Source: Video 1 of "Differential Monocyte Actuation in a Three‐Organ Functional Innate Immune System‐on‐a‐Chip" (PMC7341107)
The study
The authors build a pumpless chip with human liver cells, iPSC-derived cardiomyocytes and skeletal muscle in separate chambers sharing serum-free medium. They add THP-1 cells (a human monocyte line) to the medium at 250,000 cells per mL and test how these respond to drugs or inflammatory stimuli.

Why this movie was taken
It is part of the basic description of control, undosed systems, one of a series at days 1, 3, 5 and 7; this is day 1 (THP-1 cells added at assembly on day 0). Medium is driven by gravity on a rocking platform (1 oscillation per min, 1° amplitude); inner surfaces were coated with BSA to limit sticking. Single panel with no clock or scale bar; no fluorescent marker is mentioned. Imaging mode, chamber, frame interval and whether the platform rocked during filming are not stated. The dark lines ending in dots are probably wires and electrodes of the cardiac microelectrode array, but the paper does not label them. About half the frames are duplicates.

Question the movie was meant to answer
Where are the THP-1 cells one day after addition, and do they move or stay attached to surfaces?

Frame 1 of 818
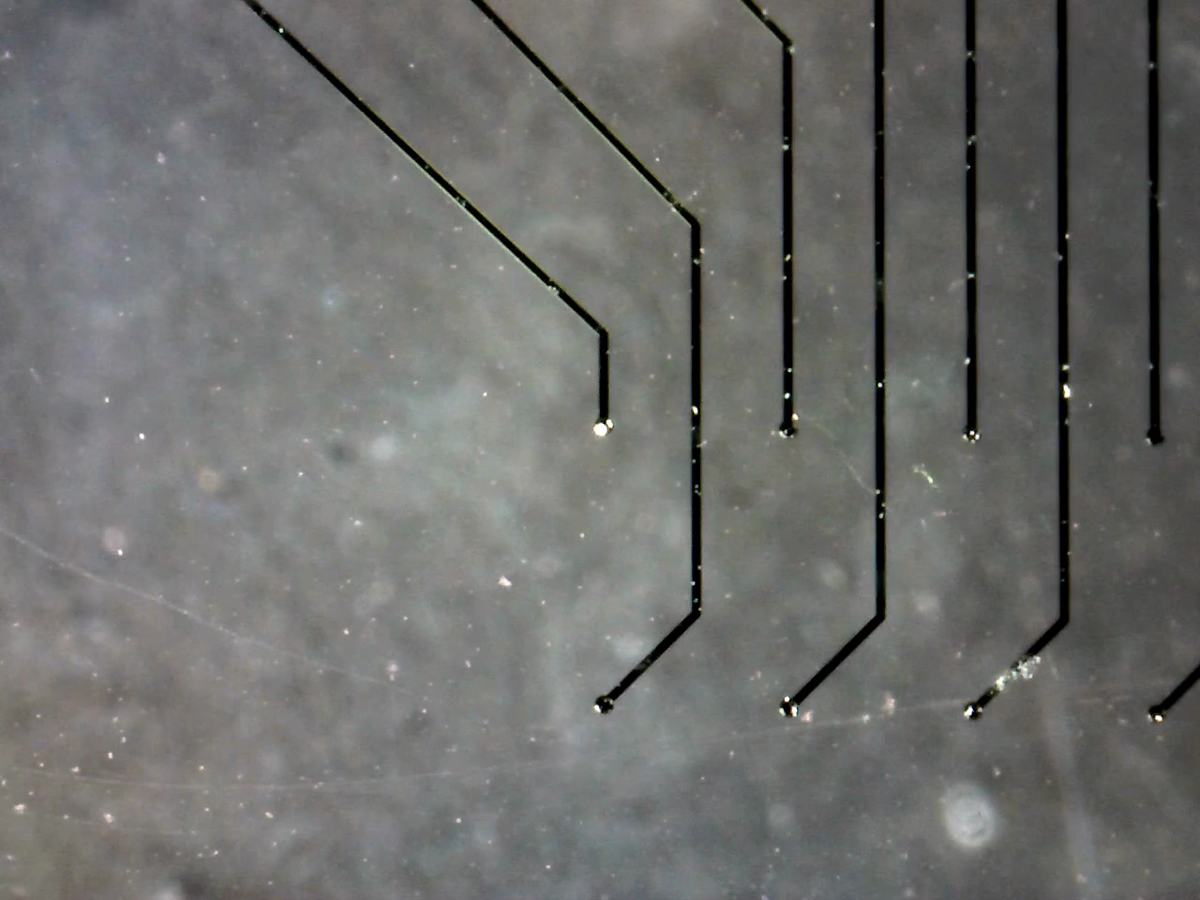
This chip puts human liver cells, iPSC-derived cardiomyocytes and skeletal muscle in separate chambers that share one serum-free medium, so whatever one tissue secretes can reach the others. THP-1 monocytes supply the immune component. In culture this line normally grows as round, non-adherent cells, and inflammatory activation or differentiation toward macrophages makes it stick and spread. Gentle rocking should carry suspended cells back and forth, while the BSA coating limits attachment to the walls. The movie asks whether undosed THP-1 cells still behave as a circulating population after one day, or have settled and attached.

Small, compact, light-scattering particles lie scattered between the probable electrode wires and over them. Many are probably THP-1 cells, which would mean they have reached this chamber, but without a marker, debris or fragments of other cells could look the same. Those as sharp as the wires lie at or near the chamber floor, whereas the blurred discs are at another depth, perhaps cells or debris in the medium. None of the sharp particles is obviously spread, though at this magnification that is weak evidence against activation. The bright spots at the electrode tips may be metal reflections. Settling and adhesion look identical in one frame; only motion can separate them. No cardiomyocyte layer is clearly resolved.

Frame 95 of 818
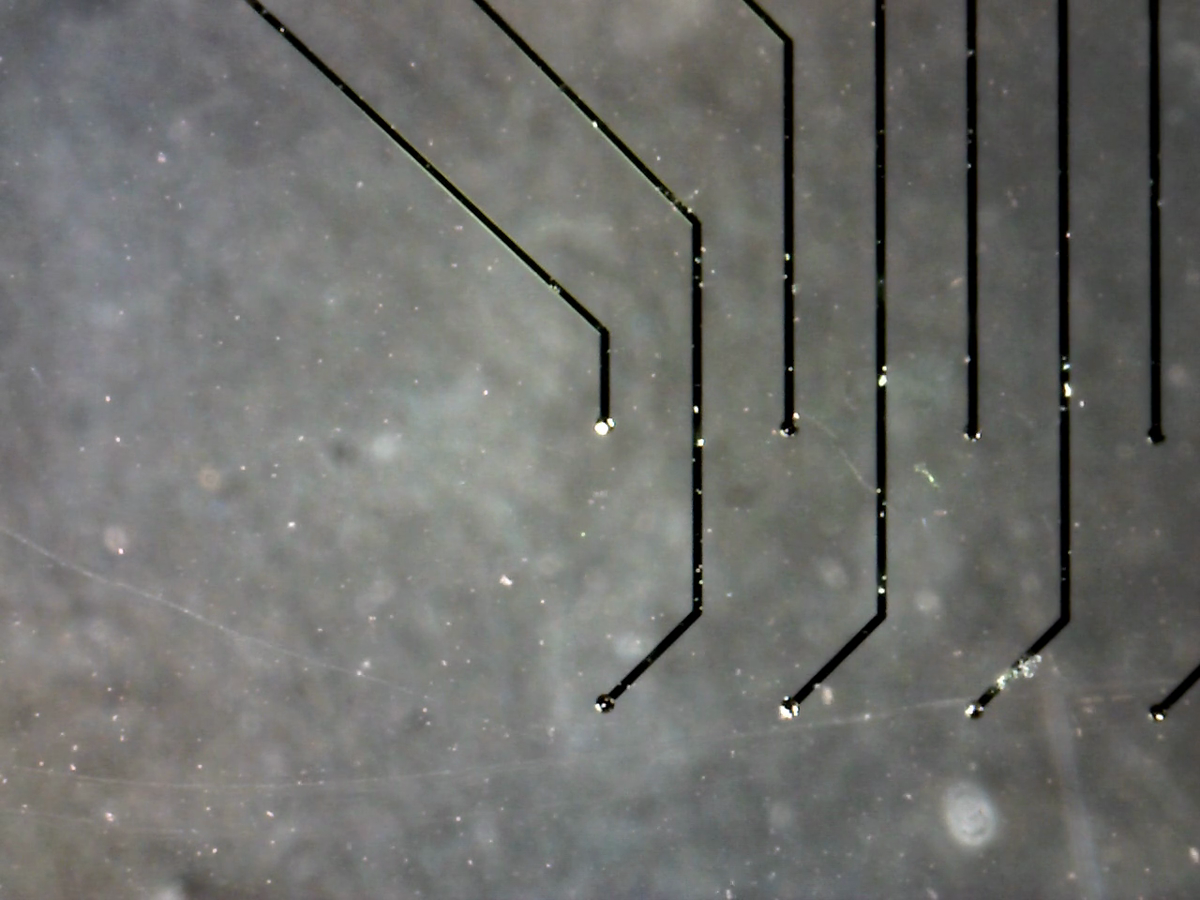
The medium reverses during this interval, and the suspended bodies report it together. At first nearly all moving particles creep from the open floor across the electrodes. They slow, halt near frame 38, and by the current frame drift back outward, toward the open floor, ever faster. A large pale aggregate beyond the second lower electrode rides away and returns. A shared halt and reversal fits medium transport, as rocking would produce, far better than crawling. If the compact mobile bodies are THP-1 cells, as seems likely, at least part of the monocyte pool is still suspended after a day.

Many other particles, and the clump on one wire, stay put: attached cells, resting cells, or debris. Two are only partly fixed. A pale irregular particle creeps onto the second lower electrode and hangs there. Beside the vertical run of the second diagonal wire, a short streak swings onto the metal near frame 83 and brightens without leaving, as a body held at one point might.

The larger blurred discs stay fixed, so they are unlikely to be floating cells, as I suggested; marks on another surface fit better.

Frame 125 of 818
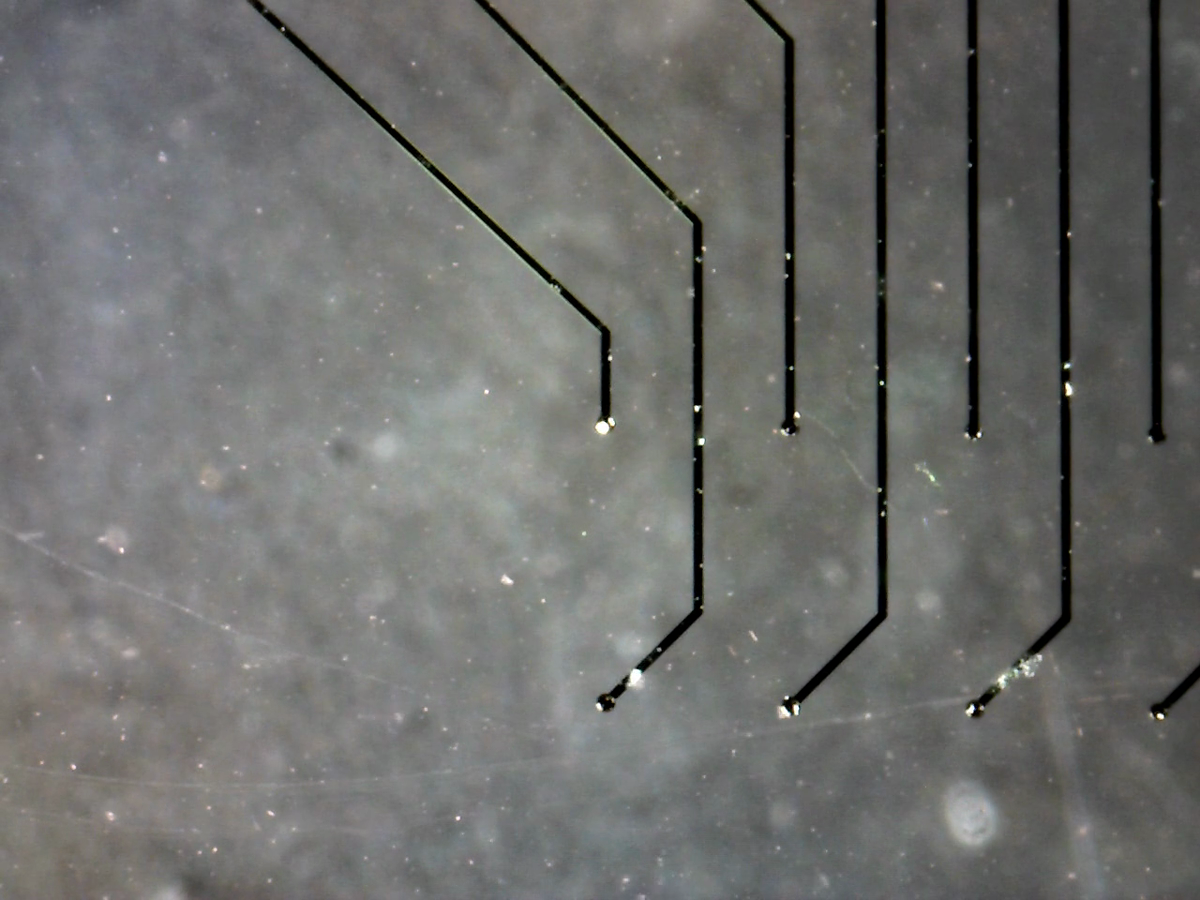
The medium is carrying the suspended material outward across the chamber floor, every followed particle sharing the heading, and one passenger stands out. The pale, irregular aggregate that had turned back crosses the angled wire of the second lower electrode, drifts over open floor and reaches the neighbouring wire without stopping. It may be a small THP-1 cluster, though debris would drift the same way. It looks brighter over metal because the background is dark there, not because it has changed state.

Contact has more than one outcome. The aggregate passes the second electrode while the smaller pale particle lodged there stays, so the current is not yet strong enough to free that one.

Between two wires to the far side, a faint streak that had pointed across the wires turns over near frame 117 and becomes a short bright body pointing outward, without drifting away. With the earlier streak beside the second diagonal wire, this suggests bodies anchored at one point that the new flow direction swings downstream. The wire-bound clump and most other fixed particles hold their positions, which does not distinguish adhesion from settling.

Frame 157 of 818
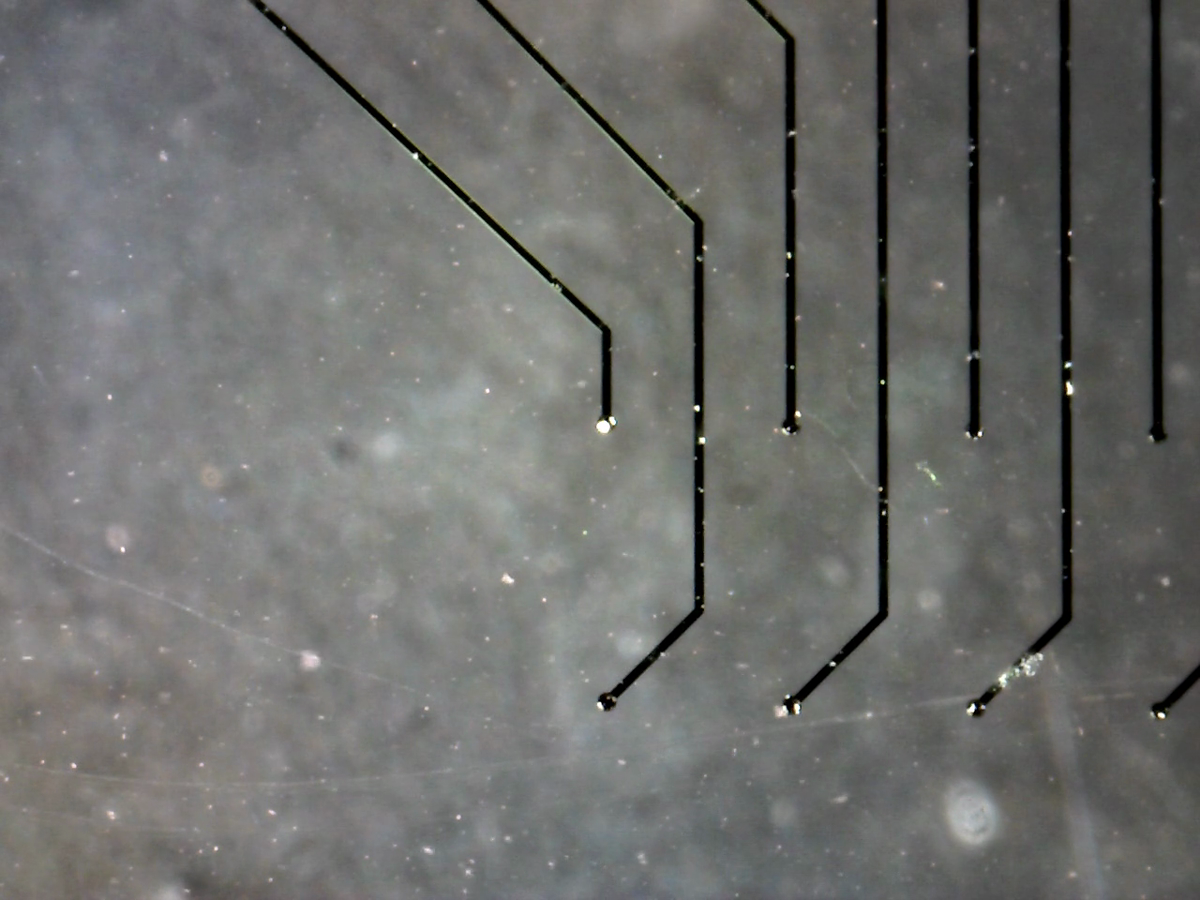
The medium is still carrying the pale aggregate, and the whole suspended fraction is gathering speed. The aggregate leaves the wire and crosses the open floor in the same direction, covering nearly two lower-electrode spacings without stopping or turning. The wire therefore did not hold it, and its duller look over clear floor supports the background explanation for its brightness. It remains compact with no visible spreading, which favours passive transport of a small THP-1 cluster, or debris, over crawling.

Duplicated frames make its individual steps uneven, but the acceleration is real and shared: the typical moving particle is about one and a half times as fast as in the last interval. A field-wide rise fits a building medium current, as rocking would give, better than one particle meeting faster fluid away from the floor.

Smaller particles also come and go over wires, including a pair above one electrode tip, so the mobile pool is not just this aggregate. The pale particle at the second electrode, most floor particles and the wire-bound clump stay put, so mobile and stationary populations coexist within the same region.

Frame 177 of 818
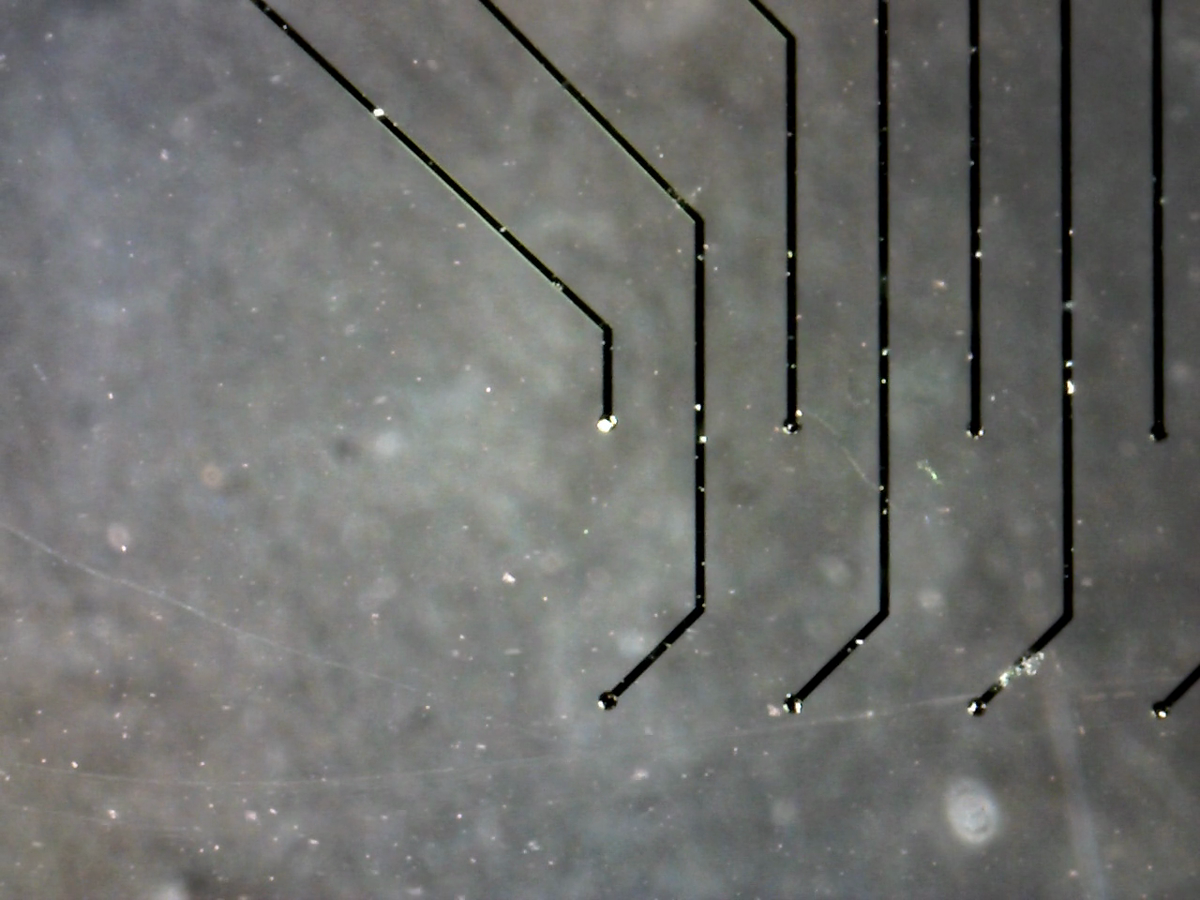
The medium carries the pale aggregate to the edge of the imaged area, and it is gone in the current frame. It keeps its nearly straight course across the open floor and neither settles nor lodges, so this particle shows no sign of sticking along this path. Its outline changes slightly, perhaps as it tumbles, and it looks stretched along its path just before leaving, probably motion blur rather than a cell extending to crawl. It could still be a THP-1 cluster or debris.

The current is still building: the typical moving particle is about a third faster than in the last interval, all on the same heading. The aggregate's alternating short and long steps therefore come from duplicated frames rather than from starts and stops.

Smaller particles keep appearing and disappearing along the diagonal wire, so traffic continues. The neighbouring floor particles and the wire-bound clump remain in place as the aggregate passes, and the pale particle at the second lower electrode has only crept toward its outer edge. Settled and adherent cells still cannot be told apart by position alone.

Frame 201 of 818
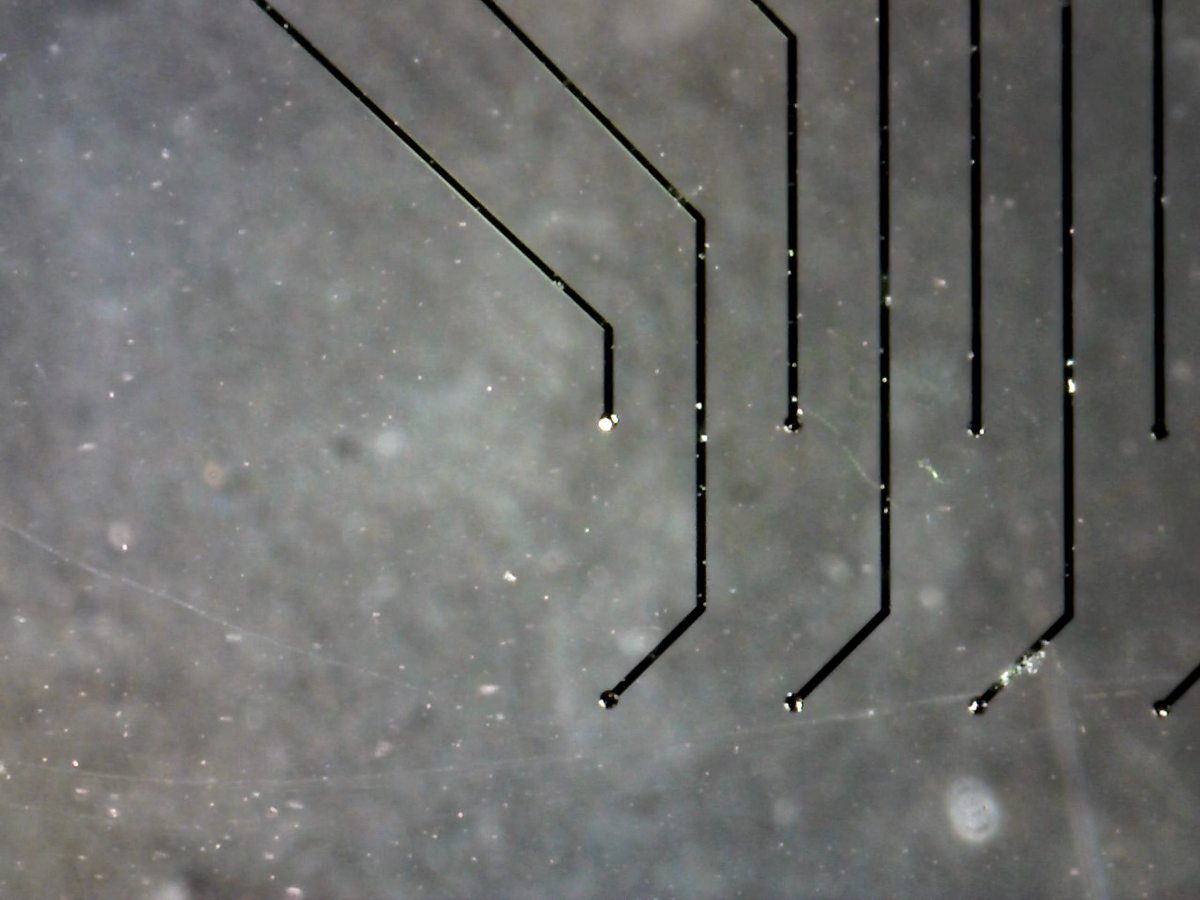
The outward current is at its fastest, and it now frees a particle that an electrode had been holding. The pale, irregular body that had hung on the second lower electrode creeps off its outer edge until about frame 183, far slower than the surrounding particles. It then breaks away and moves faster than most of them. It follows an almost straight line, passes over the neighbouring electrode tip and continues across open floor. The suspended material was moving past it all along, so the delay was a local hold and not slack medium. Its release as the current peaks suggests a weak, reversible contact at the electrode that drag overcame. It could be a THP-1 cluster or debris, and its compact outline and steady heading favour transport over crawling.

All other followed particles share its heading. Their speeds differ about threefold, perhaps because they ride at different heights above the floor. The bright floor particle and the wire-bound clump do not yield to the same current, so at least they are held more firmly than this one, or lie where the flow is weaker.

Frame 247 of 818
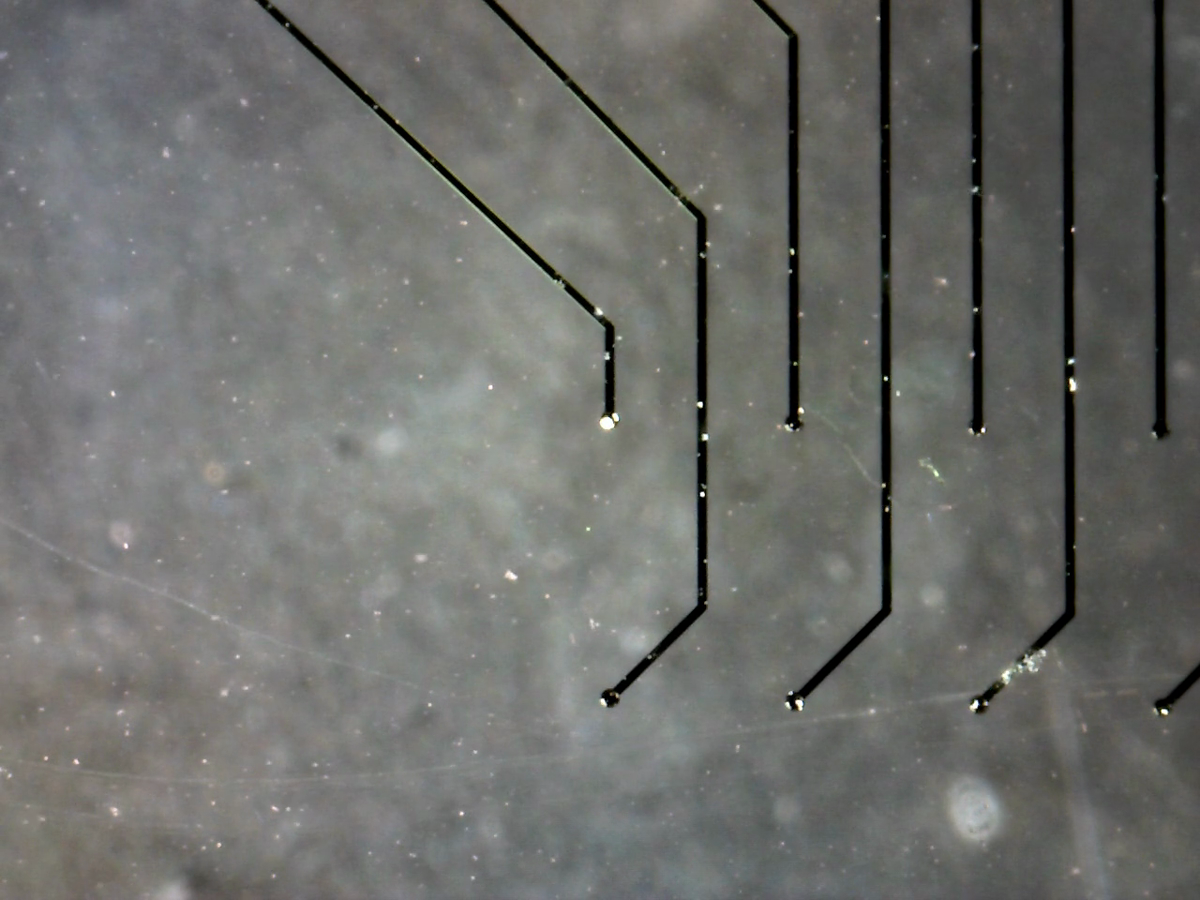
The suspended fraction keeps passing through, but the larger passengers have thinned out. The second pale aggregate is no longer on the open floor where it was heading, and most of the pale particles beyond the electrodes, on the side it was drifting toward, have gone too. Medium flow has most likely carried them on. I cannot trace their exits, so settling outside the imaged area or rising out of focus remains possible. Fewer large particles probably means patchy supply rather than a change in the monocytes.

Smaller particles, probably single THP-1 cells or debris, still cross: several brighten against different wires in turn and are gone by the next sample, and a few now lie over the shortest wire and its bend. Such brief stays argue against capture there.

The bright floor particle, the wire pairs and the wire-bound clump have not moved, and no particle clearly switches from drifting to staying put. The two populations therefore show no visible exchange over this interval, though attachment itself remains untested.

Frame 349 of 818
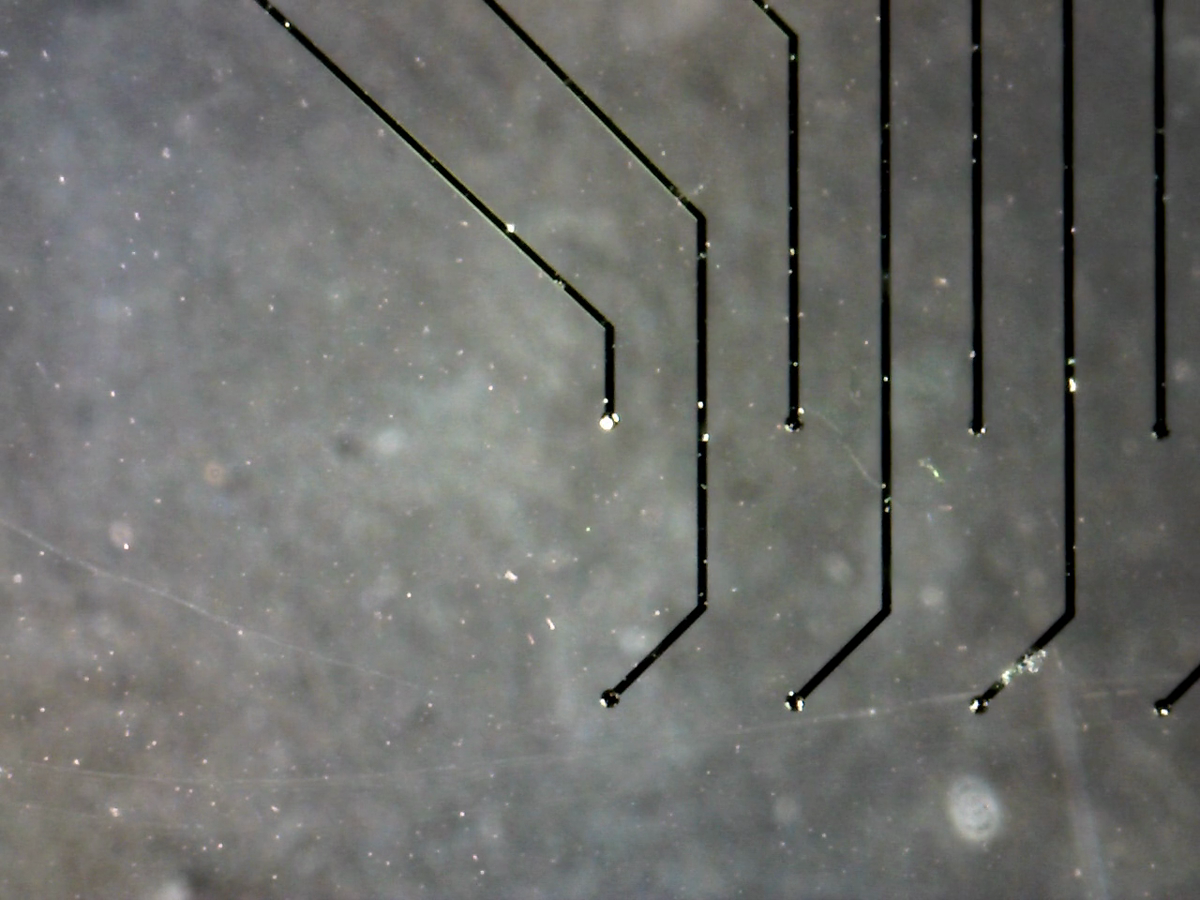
The medium current dies away across the whole field and turns. The typical outward speed falls steadily from several times its final value, and nearly all moving particles halt together near frame 338; by the current frame most of those still moving have begun to creep back toward the electrodes. A compact particle, probably a THP-1 cell or small cluster though debris is possible, shows this well. It drifts from open floor toward the long diagonal wire in progressively shorter steps and comes to rest on its edge, looking brighter against the metal. An elongated particle also arrives on the floor beside the bright stationary one and then barely moves.

Because particles in separate places stop at the same time, this is slack medium and not independent capture. It is the second such halt, after the one in the first interval, which fits a rocking turning point. The electrode image itself also shifts smoothly during the movie and is at its extreme position through this slack period, as tilting of the chip would produce.

Stationary bodies may therefore include cells merely parked between flows. The long-standing wire pairs and clump remain in place.

